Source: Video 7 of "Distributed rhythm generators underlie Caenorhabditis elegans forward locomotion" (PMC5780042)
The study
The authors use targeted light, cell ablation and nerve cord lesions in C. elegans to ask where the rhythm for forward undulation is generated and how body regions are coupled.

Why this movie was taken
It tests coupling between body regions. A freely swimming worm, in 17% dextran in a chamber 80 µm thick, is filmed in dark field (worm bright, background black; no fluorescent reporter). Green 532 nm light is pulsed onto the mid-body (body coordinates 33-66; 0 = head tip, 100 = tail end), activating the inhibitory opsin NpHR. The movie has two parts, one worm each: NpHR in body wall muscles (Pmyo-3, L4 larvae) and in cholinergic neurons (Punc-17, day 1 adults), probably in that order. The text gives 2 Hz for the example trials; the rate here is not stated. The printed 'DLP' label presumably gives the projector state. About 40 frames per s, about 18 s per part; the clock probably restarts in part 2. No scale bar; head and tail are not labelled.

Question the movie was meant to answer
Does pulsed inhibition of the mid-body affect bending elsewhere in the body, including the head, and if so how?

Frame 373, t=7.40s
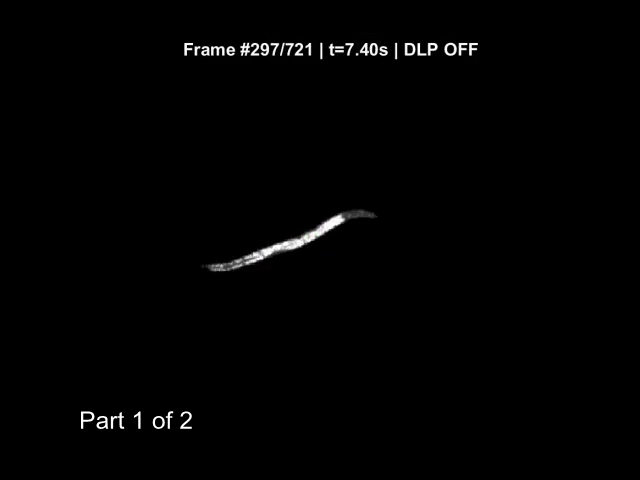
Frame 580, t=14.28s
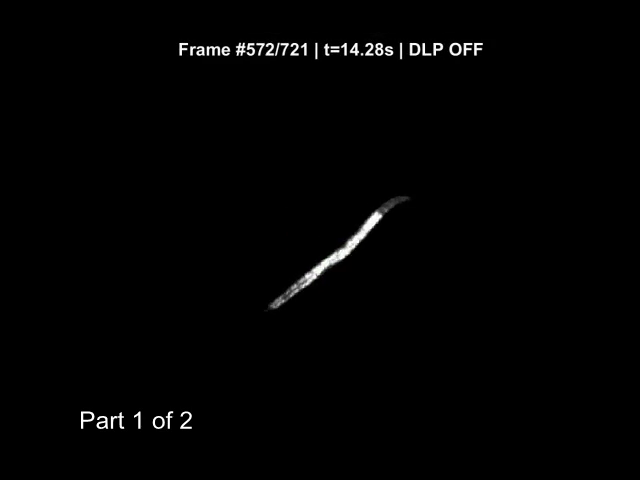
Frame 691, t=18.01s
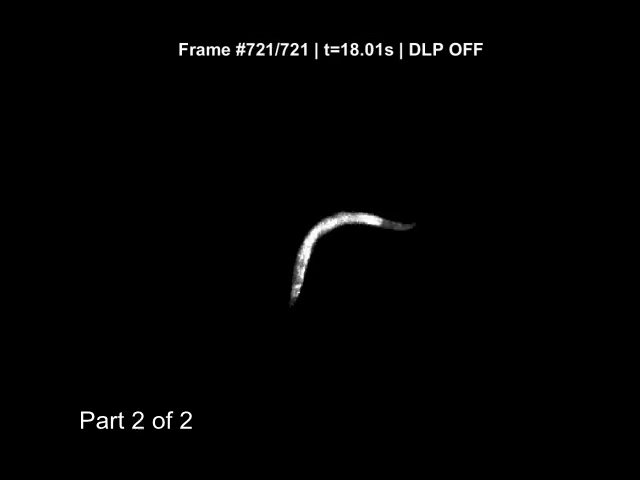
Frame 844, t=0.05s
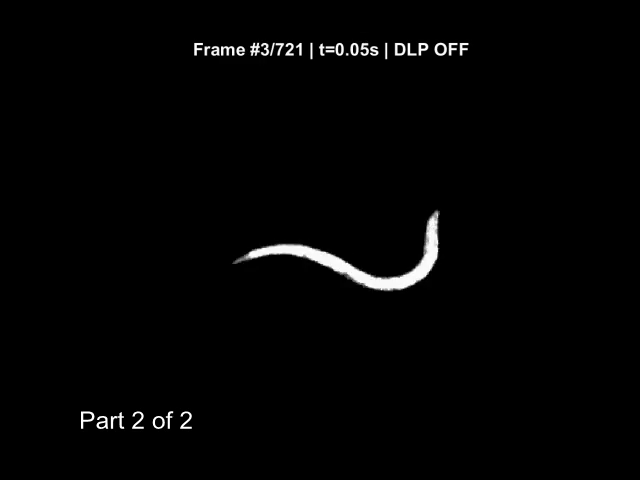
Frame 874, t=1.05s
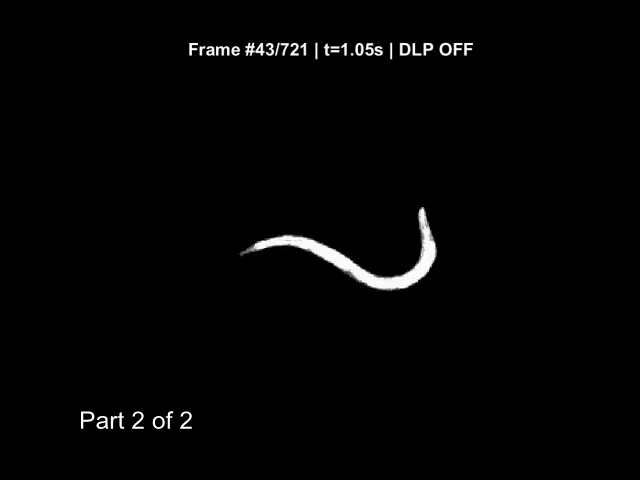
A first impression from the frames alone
Missed head switches: some pulses interrupt a bend without ending it. Seen: after pulses near 11.8, 15.0 and 15.5 s the head keeps its side. It partly unbends as light ends and deepens the same bend again; at 15.21 s it is still bent the same way, and it reverses only with the last pulse. Inference: the pulses still time head movement when they fail to switch it, so bend strength and the decision to switch sides may be separable. A threshold in curvature or rate of curvature change could explain this. The two late misses in a row could also mean that locking weakens with repeated pulses.

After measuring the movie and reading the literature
Some light pulses fail to flip the head
When the middle of a swimming worm is briefly relaxed by light about twice a second, the head usually swings to the other side at each flash, but in one worm 3 of 20 flashes failed to flip it and 2 of those 3 only straightened it for a moment; the paper already plots these events and points out the clearest ones.

First, what cannot be tested here: no pulse was timed on purpose to the worm's posture, there is no control without the opsin's cofactor, and failures are few (3 of 20 flashes in one worm, 1 of 20 in another of different genotype). Cause and mechanism are untested.

A swimming worm is given a brief flash on its mid-body about twice a second, silencing the muscles there. Its head usually changes side at each flash. In the first worm 17 of 20 flashes go with a change of side, though in 3 of the 17 the change had already begun. Three flashes, at 11.9, 15.0 and 15.5 s, do not. After the last two the head straightens by about half (92 to 49 degrees, 99 to 44) and returns to the same bend. At 11.9 s it barely dips, so the reader's 'partly unbends' holds for 2 of 3 (frames). None of 18 unlit half-cycles shows such a dip. In the second worm the first flash does the same.

How deeply the head is bent, and how long it has been so, do not separate failures from successes. This argues against a threshold on head bend alone. Mid-body bend, counted towards the head's side, does: each failure is the lowest on its side in worm 1 (3 of 3) and in worm 2 (1 of 1). After correcting for the 14 measures tried, the chance is 0.034 in worm 1 and worm 2 adds almost nothing (0.73). Several results count against it. Before the flash the separation is incomplete; one margin is minute; no single threshold fits both sides or both worms; and the amount of mid-body relaxation fails in worm 2. My reading, an inference, is that a flash flips the head once the wave has entered the lit region. Passive straightening of the neck, or stray light, could produce the hesitation. Fading of the locking has weak support in worm 1 (0.036), but there the last flash succeeded, and worm 2 failed only at the first.

The events are not new. Figure 8C(i) appears to be the first worm's trial from 2 s on, and its legend points to the late events (movie 15 s) as one head bend per flash; the text cites Video 7. Figure 8D(i) shows the second worm's early failure. The same laboratory later reported, from 991 head flashes in 337 worms, that the head may straighten briefly and then continue its bend, or abandon it, depending on phase, with a threshold model on curvature and its rate of change. What remains is a small after-the-fact correlation with mid-body bend, which more pulse-train recordings could test.

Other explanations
1. Mechanics or light spread into the neck straightens the head passively, leaving its oscillator untouched. For: neck and head unbend together (coordinates 14-26: 5.14 -> 2.74 at 15.0 s). Against: similar head and neck bends give full reversal or none. Not testable here. About 25%; can coexist.
2. Slowed head rhythm and chance alignment. For: the paper reports head slowing on neck inhibition, and 3 of 17 switches were already under way. Against: crossings cluster by pulse phase (vector strength 0.62, n = 17; 0.09 before light, which is expected from a different period and so is weak evidence); both large dips of part 1 follow pulses. About 17%.
3. Locking weakens with pulse number. For: one-sided rank p = 0.036 in part 1. Against: 5 consecutive hits between the misses, a hit at the last pulse, and the only part 2 miss is pulse 1 of 20. About 10%.
4. Tracking or display artefact: raw frames and the published curvature maps show the same. Under 3%.

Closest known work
PMC8560089 (opened; Ji et al. 2021, same laboratory; nearest): 0.1 s muscle inhibition in Pmyo-3::NpHR worms; at some phases 'the head typically straightened briefly and then continued the previous bend', at others the bend is discontinued; modelled by a threshold on curvature plus its rate of change; mid-body inhibition also tested, with a weaker sawtooth response. Same: the behaviour and the reader's threshold idea. Differs: single pulses sorted by phase, not a mid-body pulse train sorted by mid-body bend.
PMC5780042 (opened; source): plots and comments on the events.
PMC6010301 (not opened, abstract only): SMDD head proprioception.
Left as new: only the after-the-fact link between mid-body bend and hit or miss (4 misses, 2 worms).

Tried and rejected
Head bend, neck bend, head slope or time since last switch as predictor in part 1: none separates. Amount of mid-body relaxation: separates part 1, fails in part 2. One curvature threshold for both sides and both worms: fails. Fatigue: p = 0.036 in part 1, opposite order in part 2. Spontaneous re-deepening: 0 of 18 unlit half-cycles. My earlier uncorrected chance figure (0.002) is withdrawn in favour of 0.034. My earlier statement that the part 2 miss goes against the signed mid-body measure was also wrong: it fits the signed measure but not the relaxation measure. Videos 1 and 2 as repeats: no pulsed mid-body light in frames viewed.

